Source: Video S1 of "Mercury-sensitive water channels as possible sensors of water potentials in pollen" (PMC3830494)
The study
The authors grow pollen tubes in vitro, mainly of lily (Lilium longiflorum), and combine mercury treatment, osmotic permeability measurements and a computer model of tip growth to study how water entry and tip wall deposition are regulated.

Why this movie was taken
It is part of the tests of how mercury ions, often used to study water transport, affect living tubes. Pollen tubes (very probably lily; the caption does not name the species) receive 100 µM HgCl2 at the start. Single panel: a grey transmitted-light-type image with a red, yellow and blue overlay. The paper does not explain these colours and names no dye for this movie. The thick dark band is not identified. No scale bar, frame interval or clock is given; the printed "z=0.000 m" is not a time. Lily tubes in this study have a radius of about 8 µm.

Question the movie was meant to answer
What happens to the tubes, their tips and the movement of their contents after mercury is applied?

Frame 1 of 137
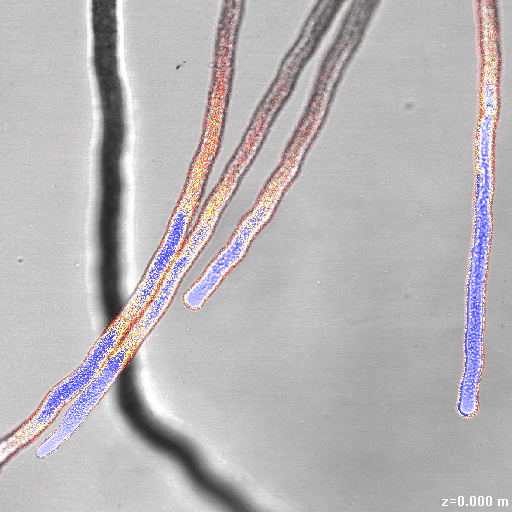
Each of these four pollen tubes is a single cell that elongates only at its dome-shaped tip. In growing lily tubes, water entering across the plasma membrane sustains the turgor that stretches the soft apical wall, while secretory vesicles fuse at the apex to add membrane and pectin-rich wall. Myosin moves organelles along actin cables, typically tipward near the cortex and back through the centre, and this streaming supplies the vesicles. Mercury binds protein thiols, so it can close sensitive aquaporins, but it can also hit ion pumps, myosin and other proteins. The experiment therefore tests whether it acts selectively on water entry or disables the tube more broadly.

At this starting point the tubes look intact: their walls are continuous, granular cytoplasm fills the shanks, and no contents have spilled. Three apices are visible, while the fourth tube runs out of view. One apex tapers and two are blunter, the isolated tube's being slightly bulbous, so shape may already differ between cells. The smoother, paler apical cytoplasm would fit a vesicle-rich zone that excludes large organelles, though the unexplained overlay, which changes from tip to shank, prevents a firm reading. A single frame cannot show whether growth or streaming is still under way.

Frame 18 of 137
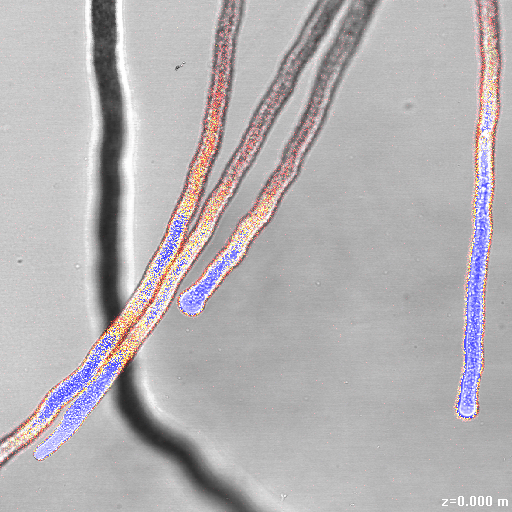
The short tube between its neighbours is shifting from elongating to swelling at its tip. Its dome has widened gradually into a rounded knob, broader than the shank behind it, while advancing by about a third of a tube width. The tapered and isolated tips advance by only about a tenth of a tube width and nearly keep their shapes, so the cells differ in their response.

Swelling needs internal pressure, water uptake and a wall soft enough to yield, so this tube has not lost its turgor and mercury has not stopped water entry outright. More probably, vesicle delivery or wall deposition is no longer focused at the pole, letting the wall expand sideways.

The isolated tube's granules can be followed. They creep tipward together, in the centre and near both sides, by roughly two thirds of a tube width or more, and slow to about half their first speed or less. No return flow is detected, so this is not the two-way streaming of a healthy tube. The granules gain on the tip and invade the smooth apical zone in both the isolated and short tubes, which probably means that the sorting of vesicles from larger organelles is failing. The shanks keep their width and no contents have escaped.

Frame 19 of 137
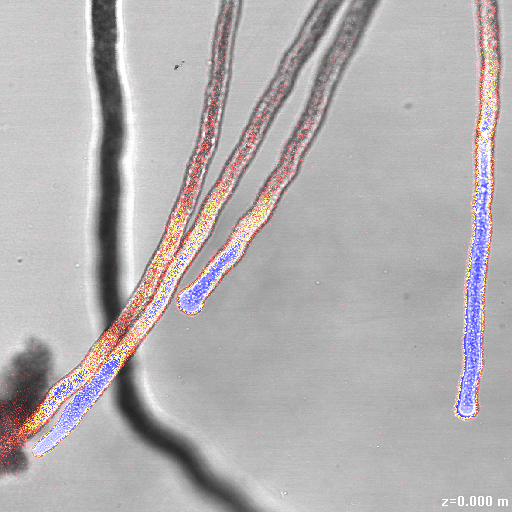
The tube that runs out of view has burst. Between these two frames a dense, dark cloud of cytoplasm appears around its far end, and along its whole visible shank the signal drops sharply while the granular filling becomes patchier. That simultaneous change makes this tube the likely source: its soluble content probably ran toward the breach. Its turgor probably drove the contents out as soon as the wall failed, so this cell was still pressurised, which strengthens the case that mercury had not stopped water entry or drained turgor beforehand.

The break itself is hidden. It was probably at or near the apex, where pollen tube walls are soft, pectin-rich and easily overstretched; in growing tubes the tip wall is thought to burst when it thins below a critical value [PMC3353927]. The stiffer shank behind keeps its tubular outline with little narrowing, as a wall can after pressure is lost. The short tube keeps its swollen knob, and the tapered and isolated tubes stay intact, so failure is not synchronous between cells.

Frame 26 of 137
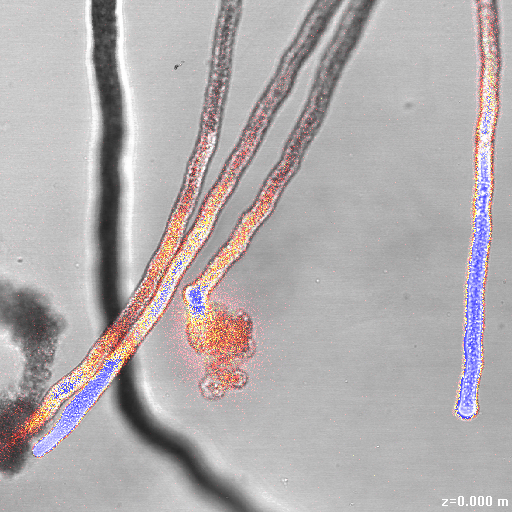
The short tube has now burst at its swollen tip, so its earlier widening ended in wall failure. The knob widens only slightly further while granules fill more of its smooth apical zone; then within one frame step a granular plume of cytoplasm pours from it, with rounded bodies at its leading edge. These are probably vacuoles or cytoplasmic droplets enclosed by membrane. The knob contracts, the shank behind looks slightly narrower and its signal falls, as expected when stored turgor is released and contents run out. A halo of signal spreads around the plume, which suggests that a small soluble substance escapes with it. This cell was therefore still pressurised, and its failure at the apex supports a weakened or misassembled tip wall rather than blocked water entry.

The first burst tube's expelled cytoplasm shifts outward into a curved mass with a paler, granular trail, and the contents of its shank creep tipward by several tenths of a tube width, so it is still draining. The tapered and isolated tubes remain intact but do not measurably advance. Near their tips, granules now creep several times more slowly than at the start, so growth and internal movement are stalling together.

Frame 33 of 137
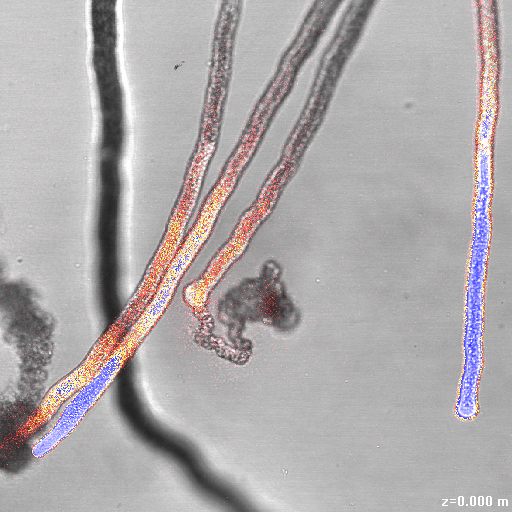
The short tube has passed from explosive release to slower leakage. Its first plume swings aside as a coherent mass, then a narrow, granular strand keeps emerging from the swollen apex and folds on itself. The stored turgor was probably spent mostly in the first moments, leaving wall recoil, residual pressure or water still entering from behind to push viscous cytoplasm through a small breach; the shank's granules still run tipward by about a third of a tube width per frame at the end of the interval. The expelled material holds together rather than dissolving, perhaps because actin, membranes and coagulating proteins bind it. The shank stays filled and tubular, so emptying is incomplete.

The overlay signal fades in the plume, its surrounding haze thins to a trace, and the signal weakens in the knob and nearby shank, while the tapered and isolated tubes keep theirs. This would fit loss of a diffusible fluorescent substance from the opened cell, though its identity is unknown. Both intact tubes show no clear advance or swelling, and near their tips granules have almost come to rest. The first burst tube's debris rearranges only slightly, but the contents of its shank still creep tipward, so it continues to drain.

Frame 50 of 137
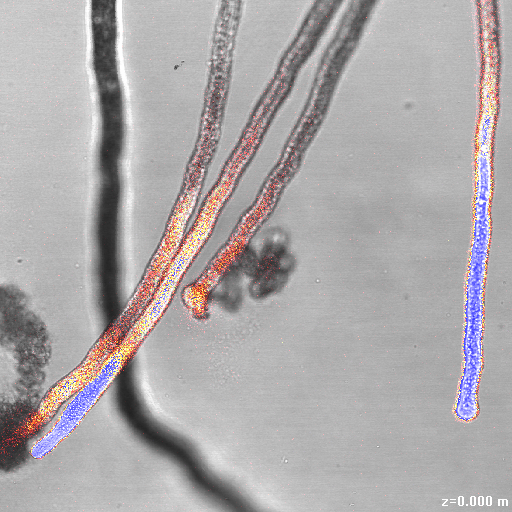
The short tube's leak has nearly stopped, and its expelled cytoplasm stays cohesive before giving way abruptly. For most of the interval the strand barely lengthens, as expected once the driving pressure is spent. Then, within one frame, a dark, labelled plug of cytoplasm appears at the breach and the strand blurs as it lifts out of focus; two frames later it has parted from the apex, leaving a stub. The strand seems to be carried off with the main mass, which swings against the shank as rounded lobes. A brief second discharge probably pushed it loose. Fine granules already lie beside the strand before it parts, so small organelles or vesicles were probably shed gradually. The overlay signal keeps weakening in this shank.

The first burst tube drains faster than before: a pale stretch inside its shank moves tipward by two or three tube widths, with granular cytoplasm following. The two intact tubes keep their signal and show no leak. Their tips advance by less than a tenth of a tube width and the isolated knob widens by a few per cent, so some wall still yields under pressure. Near both tips the granules hardly move at all, and in the isolated tube they now reach into the dome, so the clear apical zone is lost.

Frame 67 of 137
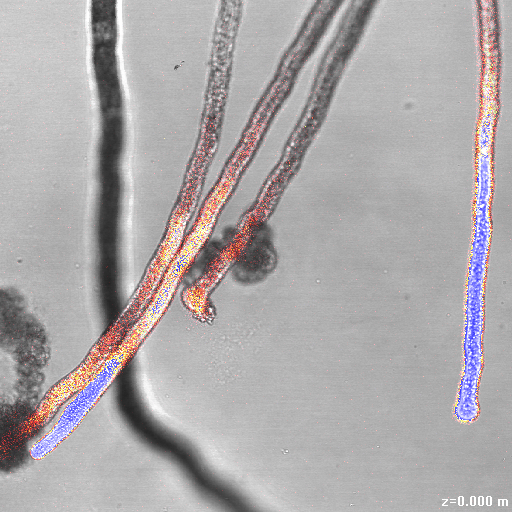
The short tube's escaped cytoplasm has settled, and the cell now leaks only in traces. Its main mass swings across the shank early in the interval and then stays as a compact, lobed clump on both sides of it, so it probably adheres there, held by membranes and aggregated protein. At the apex the broken stub gains a small cluster of rounded granules soon after the swing and then changes little. This suggests a slight residual ooze through a nearly plugged or pressure-free breach. The knob keeps much of its signal, so the remaining signal-bearing material may be retained; the stronger-looking shank signal beside the clump may only reflect the darker background.

In the first burst tube, the pale stretch creeps about one more tube width tipward, more slowly than before, consistent with fading drainage. The tapered and isolated tubes do not leak. Their tips advance by only a few hundredths of a tube width, and the isolated knob keeps widening very slightly, so turgor probably persists. Near both tips granules have all but stopped, and in the isolated tube the same granules keep their places relative to one another. Organelle transport there has failed while the cell is still closed, so vesicle supply to the wall has probably failed too.

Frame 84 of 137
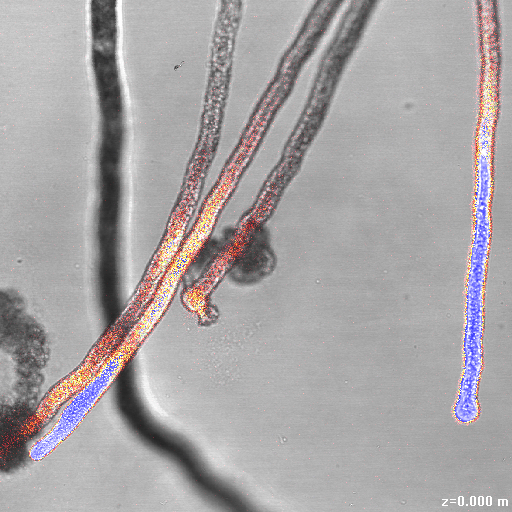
The short tube has almost stopped leaking, and the little material still at its breach is rounding up rather than dispersing. The ragged stub of granules gradually becomes a smoother, rounded bud on a short neck, less than a tube width across. A membrane, or a gelled surface of coagulated protein, probably encloses it, with surface tension or a trace of residual outflow shaping it. This fits a plugged, nearly pressure-free breach, but does not show that the cell has resealed. The knob keeps its signal, and the large expelled clump stays stuck to the shank.

The contents of the first burst tube's shank move tipward by about a third of a tube width, so drainage is fading. The isolated tube's knob continues to round out: it is now nearly a fifth wider than at the start, with an advance of about a quarter of a tube width. The tapered tip has also become blunter and a little longer. Such slow creep fits turgor still acting on a yielding wall that is no longer being shaped by focused deposition. Meanwhile granules near both tips are effectively motionless. Retained signal and smooth outlines show no leak.

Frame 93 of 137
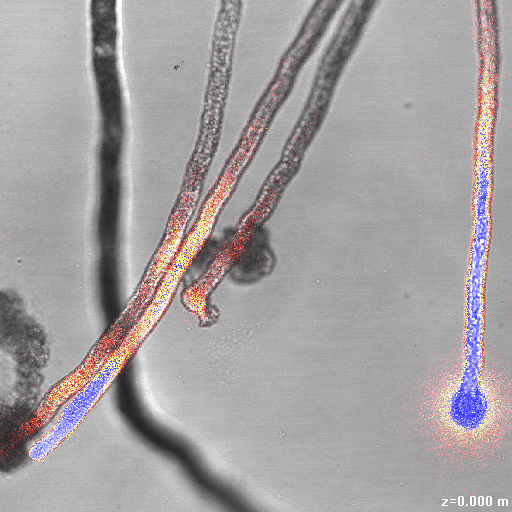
The isolated tube has now burst at its apex, so its long arrest was not a safe resting state. Its bulbous tip creeps on by only a few per cent in width; then, within one frame step, a dense, granular ball of cytoplasm, wider than the knob, engulfs the apex. The tube was therefore still pressurised well after mercury was added, although its granules had long come to rest, and its wall probably failed once stress exceeded the strength of an apex that was no longer being properly renewed. Inside the shank, the contents become streaky and the strongly labelled column withdraws tipward, as expected if cytoplasm is being driven toward the breach.

The signal, confined to this cell until now, spreads as a halo that weakens with distance from the ball. That supports a small, diffusible substance escaping ahead of the cohesive cytoplasm, although out-of-focus light from the ball may contribute. The short tube's bud and clump hardly change. Only the tapered tube stays visibly intact, so tubes with bulbous apices may be more prone to rupture, but four cells cannot establish this.

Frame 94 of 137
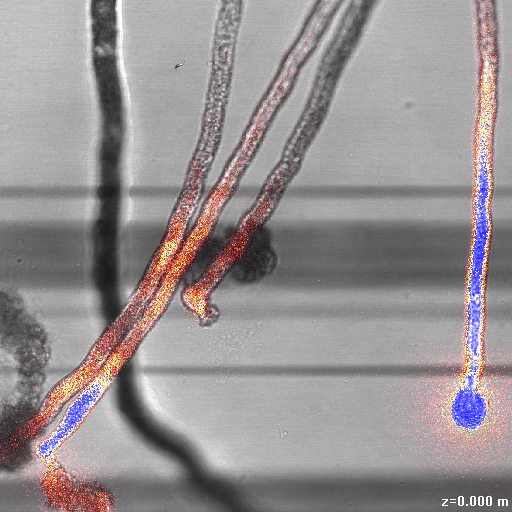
The tapered tube, the last intact cell, has now burst, so mercury arrested its growth without removing its turgor. Within one frame step a cohesive, granular plume leaves its apex, and the tip recoils and narrows as wall tension is released. The shank behind becomes paler, and its signal falls well back from the tip, as expected if pressure drives cytoplasm toward the breach along much of the tube. I suggested that bulbous apices might be more prone to rupture; this tapered tip burst only one frame after the isolated tube's, so its shape gave no lasting protection.

The isolated tube's ball does not grow, so its explosive phase is over, but the labelled column thins just behind the ball. Its halo thins and spreads while the ball stays strongly labelled, which favours a diffusing substance over out-of-focus light. The two bursts nearly coincide, perhaps by chance or through a shared disturbance; the dark bands are a transmitted-light fault and cannot settle this.

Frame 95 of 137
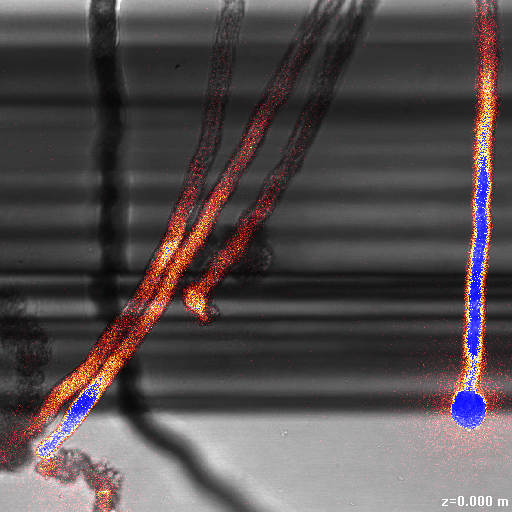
The tapered tube is still discharging, but its outflow has become a narrower cord, so the fastest release was probably over within a frame or two. The broad plume at its apex is replaced by a granular cord that bends sharply and runs out of view. As in the short tube, the escaped cytoplasm stays cohesive, and probably buckles as viscous material is pushed into still medium. Its signal is patchy: a small labelled lump sits at the breach, the next stretch is almost unlabelled and signal returns further out. The strongest signal inside the tube no longer fills the apical stretch evenly, which fits soluble content being lost while organelles and gelled cytoplasm hold together.

The isolated tube's ball keeps its size and strong signal while its halo thins further. A clot of cytoplasm may already restrict its breach, yet the strongly labelled column has drawn back from the ball and left a thinner stretch of signal, so soluble content is probably still escaping. The transmitted light drops across most of the field without extinguishing the overlay, which supports a separate fluorescence signal but prevents reading granule movements in the shanks.

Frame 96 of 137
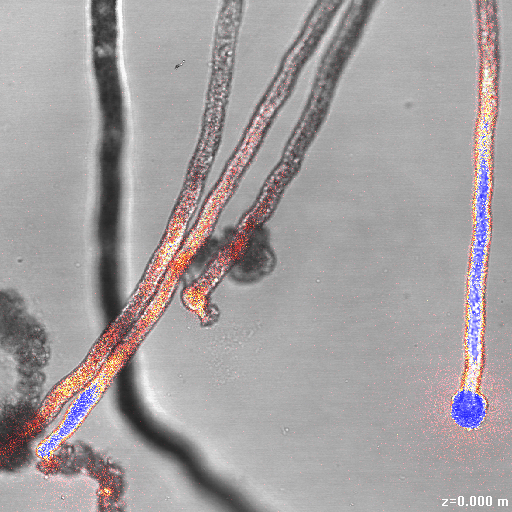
The tapered tube's discharge has slowed sharply: its granular cord keeps the same bent path out of view and shifts outward by less than half a tube width. Most of the driving pressure has therefore probably been spent, leaving viscous cytoplasm to creep or drift. The strongest signal still fills part of the apical stretch, so some labelled material remains inside the opened cell. The return of transmitted light alters the overlay's appearance, so small differences in signal strength should not be read as loss.

With the shanks visible again, all four ruptured tubes keep continuous side walls and granular contents, which confirms that the breaches are local and emptying is incomplete. Since the last clear view two frames ago, the isolated tube's granules have moved tipward along the whole visible shank by about 0.3 to 0.5 tube width, although its ball has not grown. The clot therefore probably holds back cytoplasm while fluid and small solutes still leak past it. Fine granules still lie scattered beyond the short tube's bud, which argues weakly against strong stirring of the medium as the cause of the two nearly coincident bursts.

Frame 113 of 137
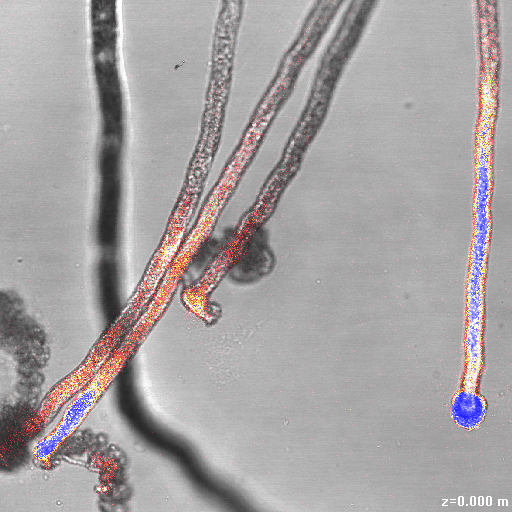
All four burst tubes come close to rest, with their driving pressure largely spent but much of their cytoplasm still inside. The isolated tube's halo thins to about a seventh of its starting extent by the middle of the interval and is barely detectable at the end, while its ball keeps most of its size and its strong signal. Out-of-focus light from the ball would have persisted, so the halo was mainly a diffusible substance whose release has nearly ceased. Its shank contents creep tipward by about two thirds of a tube width, mostly early on, then slow to about a fiftieth of a width per frame, consistent with a breach increasingly blocked by coagulated cytoplasm.

The tapered tube's cord settles early into lobed, granular masses beside a thin pale strand, perhaps stretched membrane or gelled cytoplasm, and then hardly moves. Its apex becomes slightly blunter over the same few frames and stays strongly labelled, and granules behind it creep tipward and slow, so a little material may have packed behind the breach. The short tube's bud shifts only slightly. None of the tubes regrows a tip, so nothing indicates recovery; plugging here is probably passive rather than active repair.

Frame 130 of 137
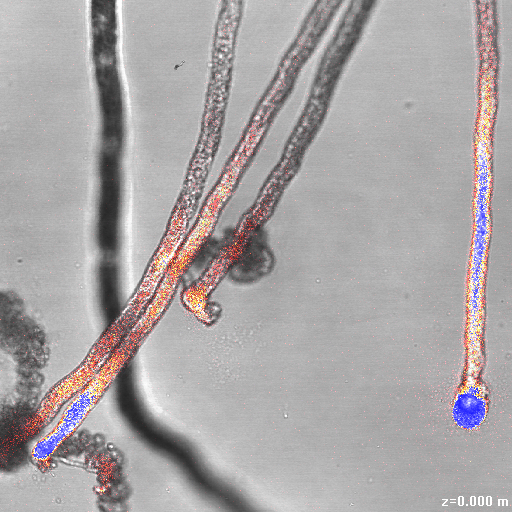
The isolated tube has leaked again, so the plug over its breach was not a lasting seal. For about the first two fifths of the interval its contents only creep; then granules along the whole visible shank surge tipward by about a quarter of a tube width per frame, some two to three tube widths in all. Over the same frames an irregular, granular collar appears where the shank meets the ball, first on one side and later on the other, and a faint, speckled halo returns, roughly a tenth as dense as after the first burst. Signal in the shank just behind the tip thins, and the strongly labelled column becomes sparser, as expected if its soluble content escaped. The ball keeps its size and strong signal, so the coagulated cytoplasm probably held while a gap opened at its edge.

The flow runs the length of the shank, so it needs a push from further back: probably remaining pressure, sustained by water entry or slow wall recoil, released when the clot loosened. It is already slowing by the end. My earlier reading of a plugged breach therefore holds only as a temporary, partial block. The other tubes show no regrowth; the first burst tube's mid-shank contents still creep tipward slightly.

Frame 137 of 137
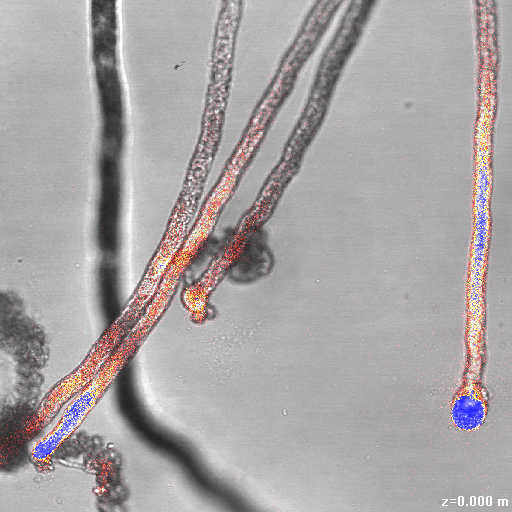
The isolated tube's renewed leak is dying away, while the last visible rearrangement is at the short tube's breach. Around the isolated tube's ball the faint halo thins and the collar settles. Its granules still creep tipward, by roughly a tenth of a tube width per frame and slowing, and the strongly labelled column in its shank becomes shorter and sparser. Soluble content is therefore probably still draining, although bleaching could contribute. The ball keeps its strong signal.

Midway through the interval, the short tube's hooked bud gives way within about two frames to a smaller bud drawn close to the apex, with labelled material protruding beside it. A membrane-bound or gelled surface has probably collapsed or folded, so the bud was not a stable seal. The tapered tube retains its labelled apex.

No tube resumes growth. Across the movie, growth stopped or became misdirected before all four tubes burst while still pressurised. In the isolated tube, and near the tapered tube's tip, granules also came to rest well before rupture. That argues against complete loss of water entry and fits failed organelle transport and tip wall maintenance, but without an untreated control here mercury's molecular target remains open.

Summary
A pollen tube grows by balancing turgor, sustained by water entry, against a soft apical wall that vesicles must keep rebuilding. Mercury is added at the start, and times are frame numbers because no interval is known. By frame 18 the short tube had swollen at its apex while the other two visible tips advanced by about a tenth of a tube width. In the isolated tube granules crept tipward without return flow, filled the clear apical zone and slowed; by about frames 33–50 those near the isolated and tapered tips had almost stopped. The tube running out of view burst between frames 18 and 19, probably at its hidden apex; the short tube burst at its knob between 25 and 26. The other two stayed closed but kept yielding very slowly, the isolated knob widening by about a fifth and the tapered tip becoming blunter. The isolated tube burst between frames 92 and 93, the tapered tube between 93 and 94. Each visible burst ejected cohesive cytoplasm, fast at first and then slowly. From about frame 120 the isolated tube leaked again, with its contents surging two to three tube widths tipward by 130. No tube regrew by 137.

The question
The movie answers the question largely. For the tubes and tips the answer is clear: elongation nearly stops, tips swell or blunt, and all four tubes rupture at different times (first seen at frames 19, 26, 93 and 94). Forceful discharge shows that turgor persisted, so water entry was not lost completely, although reduced permeability cannot be excluded. For the contents, two phases separate. Before rupture, granules near the isolated tube's tip slow from about a twentieth of a tube width per frame to less than a tenth of that speed by frames 41–50, and to near-standstill by 67; those near the tapered tip do likewise, so movement failed while these cells were still closed. Afterwards, contents move only toward the breach: the first burst tube drains fastest at frames 33–50, and the isolated tube flows again after 120. Failed transport followed by apical rupture fits poor tip wall maintenance. In other work, a tip wall fed too slowly is predicted to thin and burst [PMC3353927]. Without an untreated control, the movie cannot prove that mercury was the cause or identify its target.

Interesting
First, labelled material behaves as two pools: the isolated tube's halo is almost gone by frame 113 while its ball stays strongly labelled. One part is probably soluble, the other bound or trapped in coagulated cytoplasm. I am fairly confident of the difference, but not of the label's identity; the overlay's strongest level shows no gradation, so partial loss from the ball could go unseen. Photobleaching recovery and a membrane-impermeant dye could test binding and enclosure.

Second, before rupture the signal falls in the tapered tube's mid-shank and the isolated tube's rear shank while both apices stay at the strongest level. This could mean that cytoplasm creeps tipward, as the granules do, or that the label bleaches or is lost. The isolated tube has no close neighbour, so stray light is not needed. Confidence is low to moderate. Ratiometric calcium, pH and volume markers would separate these.

Third, two tubes with different tip shapes burst one frame apart after a long delay. They may share a slowly reached wall limit or a disturbance of the medium, or this may be chance; confidence is low. Many tubes timed under controlled flow, with wall pectin imaging and osmotic shifts, would tell.

